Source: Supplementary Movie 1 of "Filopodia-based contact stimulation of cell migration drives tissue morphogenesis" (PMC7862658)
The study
The authors remove testes from Drosophila pupae, keep them alive in culture, and film nascent myotubes (small multinucleate muscle cells) on the testis surface, beneath an outer layer of pigment cells. They use genetic, drug and laser perturbations to study the behaviour of these cells.

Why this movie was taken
It is part of the basic description of unperturbed testes in the culture system. Three testes are shown side by side. Left: htl-Gal4 drives LifeAct-EGFP (F-actin, white) in myotubes and pigment cells. Middle: mef2-Gal4 drives LifeAct-EGFP (white) in myotubes only. Right: nuclear EGFP (green) and LifeAct-RFP (F-actin, white); the driver is not printed. Spinning disc stacks were taken every 5 min; the printed clock runs from 0 to 415 min. Culture usually starts 33 h after puparium formation; the middle testis may be older (about 46 h), but this is not certain. Scale bars 50 µm.

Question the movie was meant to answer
What do the labelled cells on the testis surface do over about 7 h, and do their position, shape and actin change?

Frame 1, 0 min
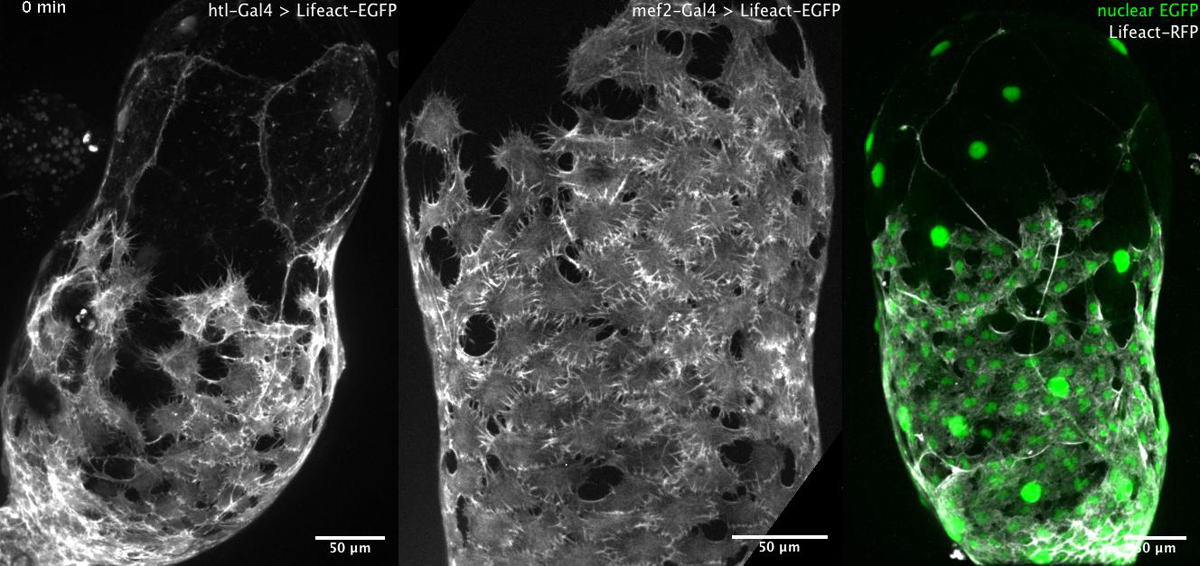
The system is a muscle sheet being built around the Drosophila pupal testis. Nascent myotubes, each with a few nuclei, lie between the germline-containing testis and an outer cover of large, flat pigment cells. From other work, these myotubes come from the genital disc, enter at the testis base and spread toward the tip while staying attached to one another, later forming the muscle that helps shape the adult testis. LifeAct reports the F-actin they use to protrude, adhere and pull, so filming intact testes tests whether cultured myotubes still advance, close gaps and reorganise their actin.

At the start, the myotubes on the left and right testes cover the basal part as a connected but perforated sheet, leaving the apical part bare of them. The thin actin outlines there probably mark pigment cell borders, and the large, widely spaced nuclei on the right testis fit pigment cells, against the small, crowded nuclei of the myotubes. The middle sheet reaches further, consistent with an older testis.

Front myotubes extend spiky, filopodia-like protrusions into free space, yet cells deep in the sheet bristle too. Several gaps have smooth, concave, actin-rich rims, suggesting edges under tension. One frame cannot show direction of movement.

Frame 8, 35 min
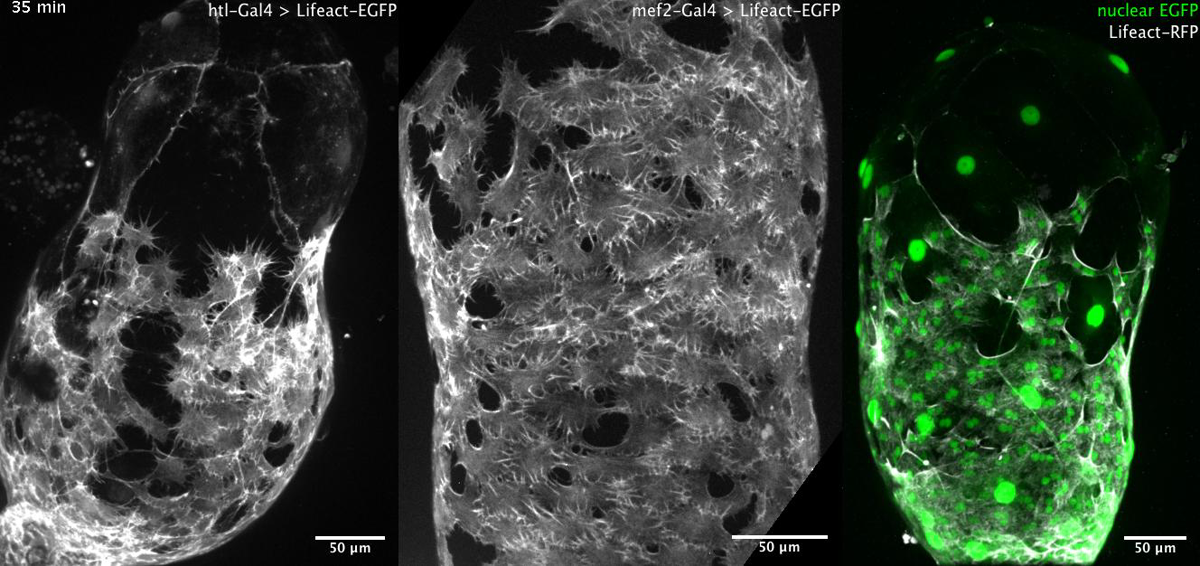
The myotubes keep moving as a connected sheet, and where contacts are missing the free edges are reshaped under what is probably actomyosin tension. On the left testis, the spiky central front group advances about 24 µm toward the tip, while the flank front hardly gains. Neighbours fill small openings behind the front, though the large central gap persists, so advance and gap closure are not in step.

The right testis shows the opposite trend locally. Near its front, on the flank, narrow openings become one wide, rounded gap with a smooth actin rim, while a strand of myotubes still bridges its apical side. Rounding like this fits cables pulling along the edge faster than protrusions can fill the space. A pigment cell nucleus that lay at the tipward edge of this gap at 0 min travels about 45 µm basally into its middle, against about 20 µm or less for other pigment nuclei. It may move partly inside its own cell, but myotube nuclei meanwhile shift slightly tipward, so the two layers can move relative to each other.

The middle sheet shifts tipward almost as a unit, with its gaps largely keeping their neighbours; drift of the whole organ could explain this, so it is not yet evidence of migration.

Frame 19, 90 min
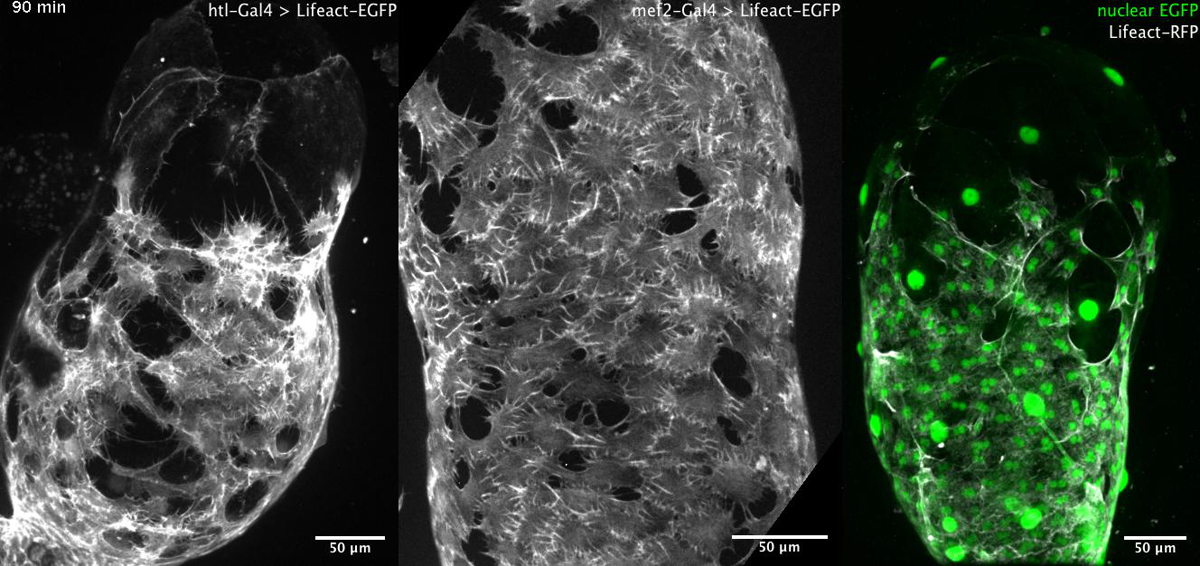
The myotubes on the left testis join into one front: two spiky groups that were separated by a notch connect through an actin-rich bridge, and the joined edge advances about 20 µm tipward with filopodia pointing into free space. Contact probably lets tension pass between the groups, drawing the edge straight.

Behind it, a protrusive group crosses the central gap and attaches to the far side by about 70 min. This divides the gap rather than closing it; both remainders persist.

On the right testis, the two cell layers slide past each other: myotube nuclei move about 10-17 µm tipward, while several pigment nuclei move 15-25 µm basally, which drift of the organ cannot produce. The rounded central gap shrinks to a slit, so a smooth actin rim does not prevent closure. Nearer the flank, another opening rounds up; its basal rim is a thick myotube edge, but part of its tipward outline is a thin line continuous with the apical outlines, probably a pigment cell border. The neighbouring gap with a pigment nucleus persists.

The middle sheet changes internally: some openings appear or widen while a basal one stays roughly in place and is crossed by strands. Whole-organ drift cannot explain this remodelling, though it still does not show net migration.

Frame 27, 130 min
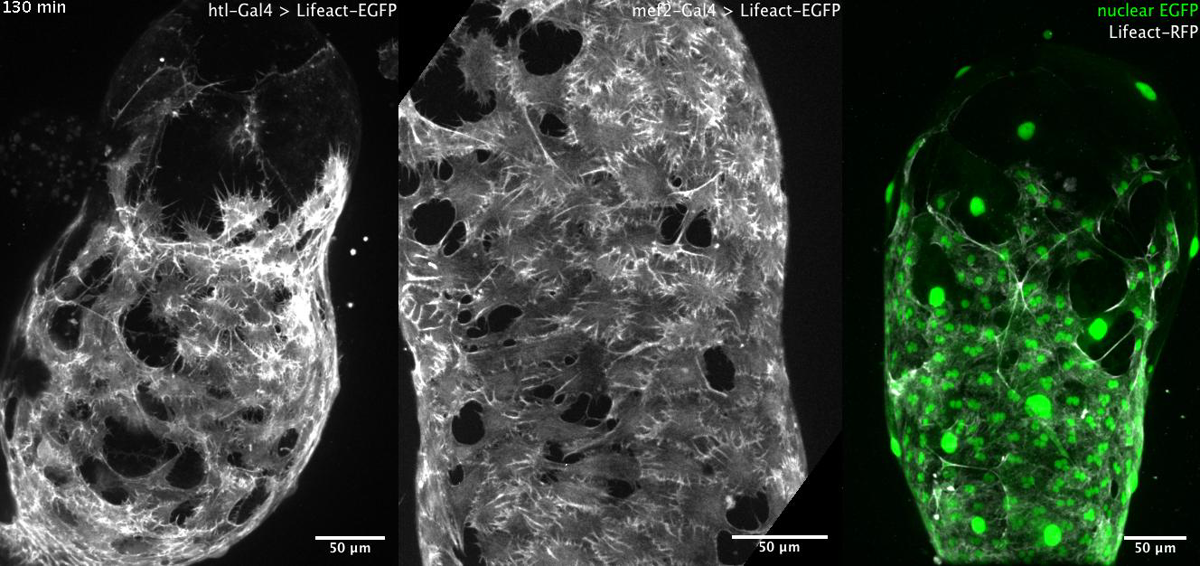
The myotubes close gaps by bridging them and drawing their edges together, while the leading edge keeps advancing. On the right testis, the central slit is reduced to little more than a trace, and nearby thin LifeAct strands converge on a compact, star-shaped node. These strands run on from the outlines over the bare tip, and the node slips about 20 µm basally as nearby pigment nuclei do, while myotube nuclei move slightly tipward. The node is therefore more probably a corner where pigment cells meet than a contractile myotube focus. In the flank gap, myotubes reach from the flank side to the pigment nucleus, splitting off a smaller basal opening spanned by a taut actin strand. The gap on the opposite side stays open.

On the left testis, the central and flank fronts both advance about 20 µm. The central spiky group narrows beside a shallow notch. A transverse actin band behind it holds its level as the front moves ahead; it begins where thin pigment outlines meet, so it may follow a pigment border where myotube actin gathers.

In the middle sheet, the most tipward openings shift slightly basally while the central sheet still moves about 5-10 µm tipward. This suggests local shortening, though tilt could mimic it, and the slowing argues against steady migration.

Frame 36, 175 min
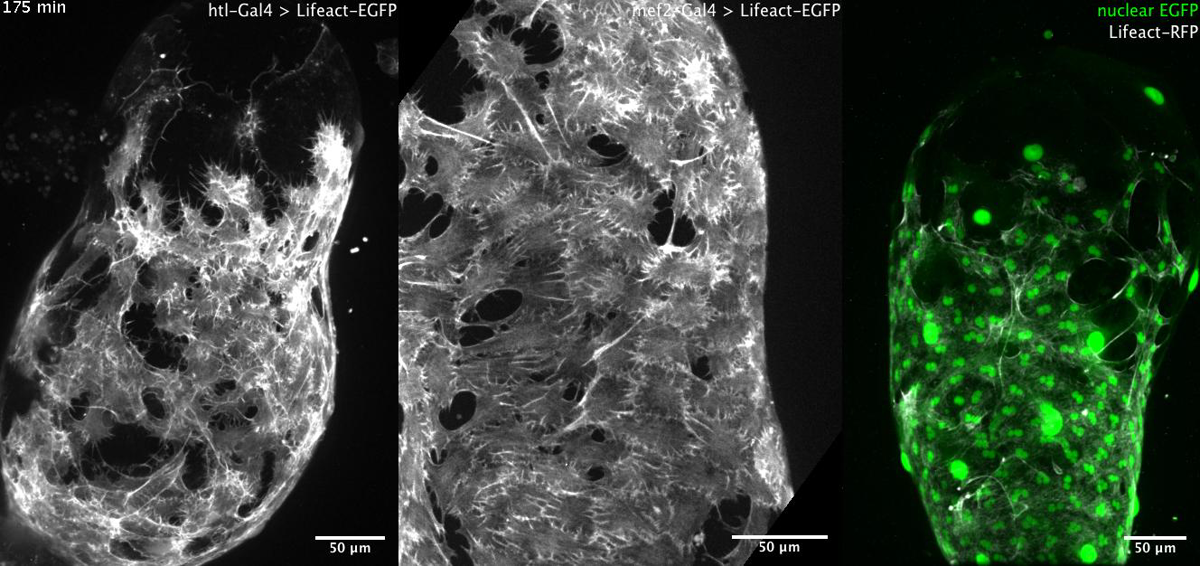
The myotube front on the left testis keeps advancing at an unchanged pace, but as separate protrusive groups. The flank group moves furthest toward the tip, about 22 µm, while central groups gain about 17 µm, fan out filopodia and leave small openings between them. The transverse actin band behind becomes dimmer and patchy but stays at the same level, so its cells are not simply drawn forward; the central gap shrinks only modestly.

In the middle sheet, myotubes exchange contacts rather than simply sealing holes. A tipward opening nearly closes as a neighbouring slit opens into a wider gap, and the strand-crossed gap persists, its tether anchored in a dense actin focus. Long, straight actin bundles lengthen nearby, suggesting stretched cells under tension, although laser cuts would be needed to prove it.

On the right testis, the star-shaped node is drawn out into a short strand, as when neighbouring pigment cells rearrange a shared border. Pigment nuclei move about 8-28 µm basally, mid-body ones furthest, while myotube nuclei around them move 5-12 µm tipward. Drift cannot give opposite directions, so the layers slide. From other work, pigment cells migrate off the testis onto the seminal vesicle while myotubes enter beneath them (PMC5769643).

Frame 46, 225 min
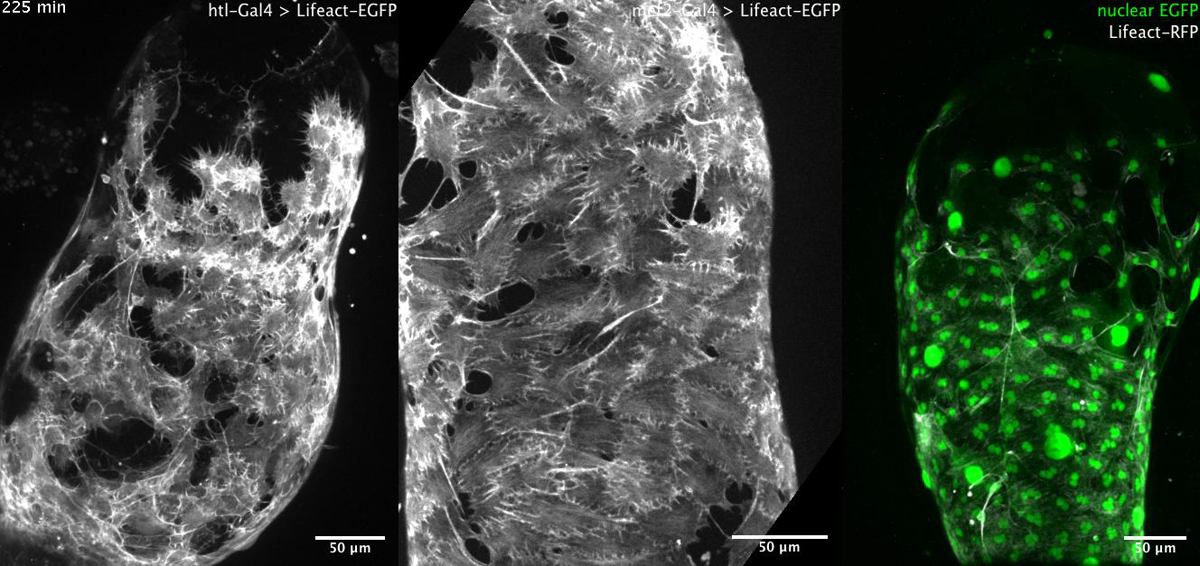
The myotubes on the right testis now close gaps that had resisted for two hours. The opening on the flank away from the pigment-nucleus gap largely fills, with small myotube nuclei appearing where it was bare. Across the testis, the round gap shrinks and myotubes close in around the pigment nucleus, almost eliminating the basal opening. More myotube nuclei also occupy the tipward region, supporting net advance, although neighbouring pigment nuclei shift in different directions. The thin strand in the centre lengthens to roughly 50 µm and forks at its basal end, the pattern expected of borders between large pigment cells.

On the left testis, the central and flank groups advance by similar amounts, about 14 and 17 µm. The central group fuses its small openings into a broader spiky front, but a deep notch still separates it from the flank group. The transverse actin band behind it brightens again and stays at nearly the same level, so it does not travel with the front.

In the middle sheet, one of two paired openings closes while its neighbour enlarges, and a slit opens as a more tipward gap seals. Contact exchange thus continues, while a straight actin bundle lengthens, probably along a stretched myotube.

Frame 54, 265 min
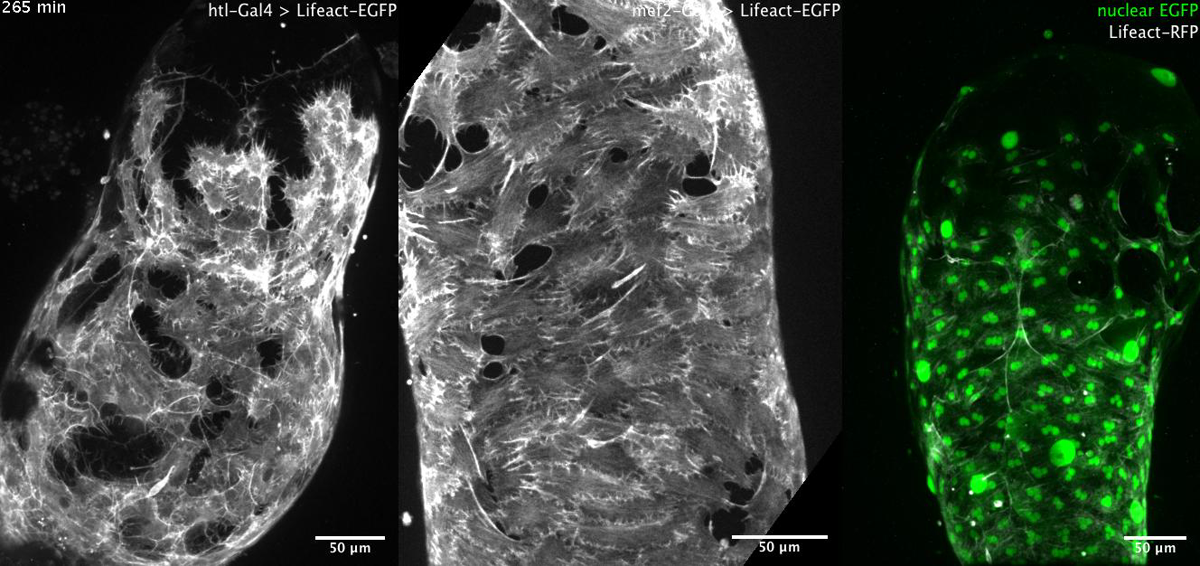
The myotubes now tighten the mature part of the sheet while its front advances modestly. On the right testis, the thin central strand forms a clear Y at its basal end, and large pigment nuclei lie one in each neighbouring sector, so it probably outlines pigment cells rather than a place where myotubes pull. On the flank, closure slows: the formerly shrinking gap stays round, and a more tipward opening widens. One pigment nucleus moves tipward as those below it shift basally, further evidence that the pigment layer deforms unevenly.

On the left testis, the central and flank groups gain only about 5-8 µm, but the notch between them deepens and the transverse band breaks into separate foci. The front still moves as the band breaks, so the band is unlikely to be a cable that carries it.

In the middle sheet, which shifts about 15-25 µm tipward, a myotube strand crossing an opening disappears and the opening rounds into a smooth oval, as released tension would predict. The strand-divided flank gap shrinks, while new holes open elsewhere. The previously lengthening actin bundle shortens and thickens, suggesting contraction or retraction.

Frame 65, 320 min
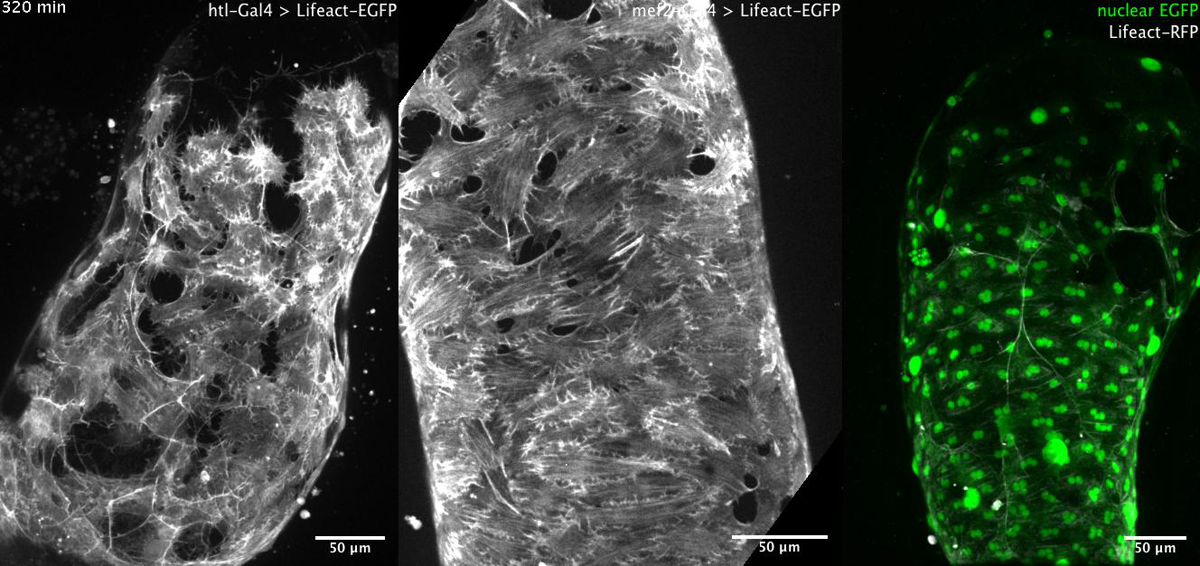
The myotubes keep closing and reopening contacts while actin inside many of them becomes more visibly bundled. In the middle sheet, the tipward half of a paired flank opening seals by about 290 min and its partner then shrinks. The smooth oval first lengthens, then filaments span it and its rim becomes irregular, so a tension-shaped edge can switch to protrusive filling. A neighbouring myotube draws its tail into a narrow, actin-rich tether that frays into fine strands, probably during detachment. Basally, parallel bundles run mostly around the testis, the orientation known for the mature muscle.

On the right testis, the central strand and its Y-shaped branches keep their shape, as stable pigment cell borders would. Front myotube nuclei move about 18 µm tipward, partly with organ drift, since most pigment nuclei now shift tipward a little too. One flank gap enlarges beneath a thick actin cable. At the opposite edge, a compact cluster of small nuclear-EGFP bodies appears just outside the organ outline at 285 min and lies over the flank by 295 min. It is probably a fragmented nucleus from a dead cell that drifted or rolled in, not a myotube dying in place.

On the left testis, the front gains only 10 µm or less; the notch rounds and its mouth narrows.

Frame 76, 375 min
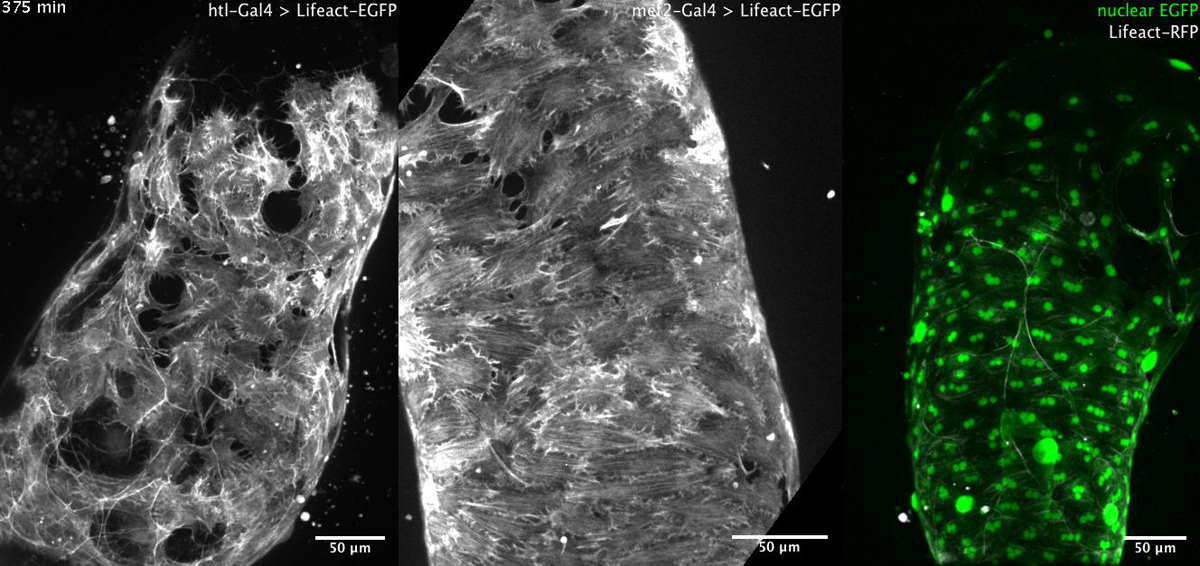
The myotubes now seal many remaining holes, while separating cells leave new ones. In the middle sheet, the flank opening shrinks steadily from 320 min to a trace beside an actin-rich, spiky myotube, and smaller mid-level and basal gaps also narrow or disappear. The myotube with the tethered tail draws tipward, leaving a ladder of parallel strands by 350-355 min that look like retraction fibres, contacts stretched as cells part. Most strands then vanish as neighbours fill the basal side of this gap, so the opening relocates tipward and rounds up. The nearby actin bundle becomes shorter and thicker, again suggesting contraction or collapse.

On the left testis, myotubes bridge the notch, leaving a smooth, round gap behind the bridge, while the front gains about 10 µm centrally and less on the flank. The large basal gap persists.

On the right testis, the central Y-shaped strands persist. The flank cable keeps its brightness although LifeAct dims across this testis, probably by bleaching, and the gap beneath it narrows but stays open; thin edges there are now hard to place. The cluster of nuclear-EGFP bodies remains at the organ's edge. Fewer bodies show, but rotation could hide them, so clearance is not shown.

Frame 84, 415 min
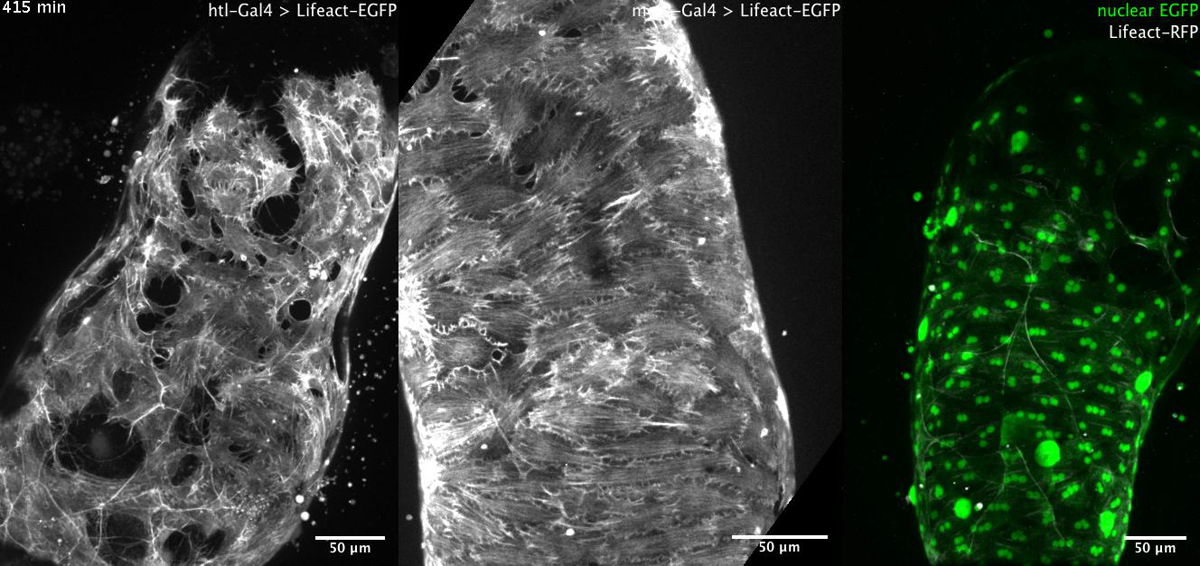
The myotubes end the movie with the middle sheet nearly continuous, because cells spread into remaining holes while keeping protrusive borders. The rounded mid-level opening shrinks mostly from 380 to 395 min, as a thin, actin-poor part of a neighbour fills it, leaving small holes crossed by strands. The larger tipward gap likewise divides into smaller rounded openings. The spiky flank myotube stays ringed by actin-rich protrusions, yet the pinhole at its end persists, so protrusive activity alone does not guarantee sealing. The nearby actin bundle splits and lengthens again, which argues against the collapse suggested at 375 min.

On the left testis, an actin-rich bridge still spans the notch, but free space deepens on its tipward side. The front hardly advances, and a small round hole opens at the flank, so contacts still break behind it.

On the right testis, the tipward end of the central Y strand and several pigment nuclei slide about 12-17 µm basally, while the myotube nuclei around them hardly move. Whole-organ drift would carry both, so the pigment layer is probably still slipping over myotubes that have almost stopped. The flank gap stays open.

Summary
Nascent myotubes spread over the testis as a connected, perforated sheet, advancing with spiky protrusions and repeatedly making and breaking contacts. On the left testis, the central front moved about 95 µm tipward by 225 min, at a nearly steady pace, then only about 25 µm more by 415 min. It advanced as separate groups that joined (90 min) and split again. On the right testis, myotube nuclei in the tipward region rose from about 3 (0 min) to 13 (225 min) and 30 (320 min). Meanwhile most pigment nuclei slid basally, some by 60-110 µm by 265 min. Gaps closed by bridging, spreading and edge contraction, but others opened, and large ones on the left and right testes lasted to 415 min. The middle sheet sealed most of its openings. Its star-shaped, spiky cells gave way by 320-415 min to cells with parallel actin bundles, mostly running around the testis, as in mature muscle.

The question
Labelled myotubes move tipward, remodel contacts, fill gaps and reorganise their actin, so the movie answers the question. Position change is clearest on the left testis, where the apical outlines hardly shift, and is supported on the right, where myotube and pigment nuclei move in opposite directions; organ drift cannot explain that. The middle sheet shifts about 100-155 µm tipward, but with no second layer labelled, organ movement cannot be excluded. Shape and actin change are clearest there: the share of oriented basal actin lying near the transverse axis rises from about half to four fifths, with protrusive borders persisting. One testis per genotype, uncertain age, fading LifeAct-RFP and no perturbation mean that the forces remain inferred.

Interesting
Pigment cells slide basally as myotubes advance beneath them. This fits their known migration onto the seminal vesicle (PMC5769643). Whether either layer pulls the other is a guess; ablating pigment cells while tracking both sets of nuclei would test it.

Long, thin Y-shaped LifeAct strands on the right testis continue from the apical outlines at 0 min, shift with pigment nuclei from 90 to 130 min, and separate large nuclei into single sectors. Similar strands appear on the left from about 200 min but not obviously in the mef2-Gal4 testis. They are very probably pigment cell borders. A junction marker with depth-resolved imaging would decide.

Smooth-rimmed gaps have different fates: the right central one nearly closed by 130 min, while a flank gap stayed open. Local adhesion or tension may decide; this is a guess. Cutting rims by laser and imaging myosin and cadherin would test it.

Close pairs of myotube nuclei are present from the start and easier to resolve later. Counts on fixed testes found no rise in nuclei per myotube (PMC4725342), so new fusion is unlikely. Any alignment of pairs with the muscle axis is unproven here.

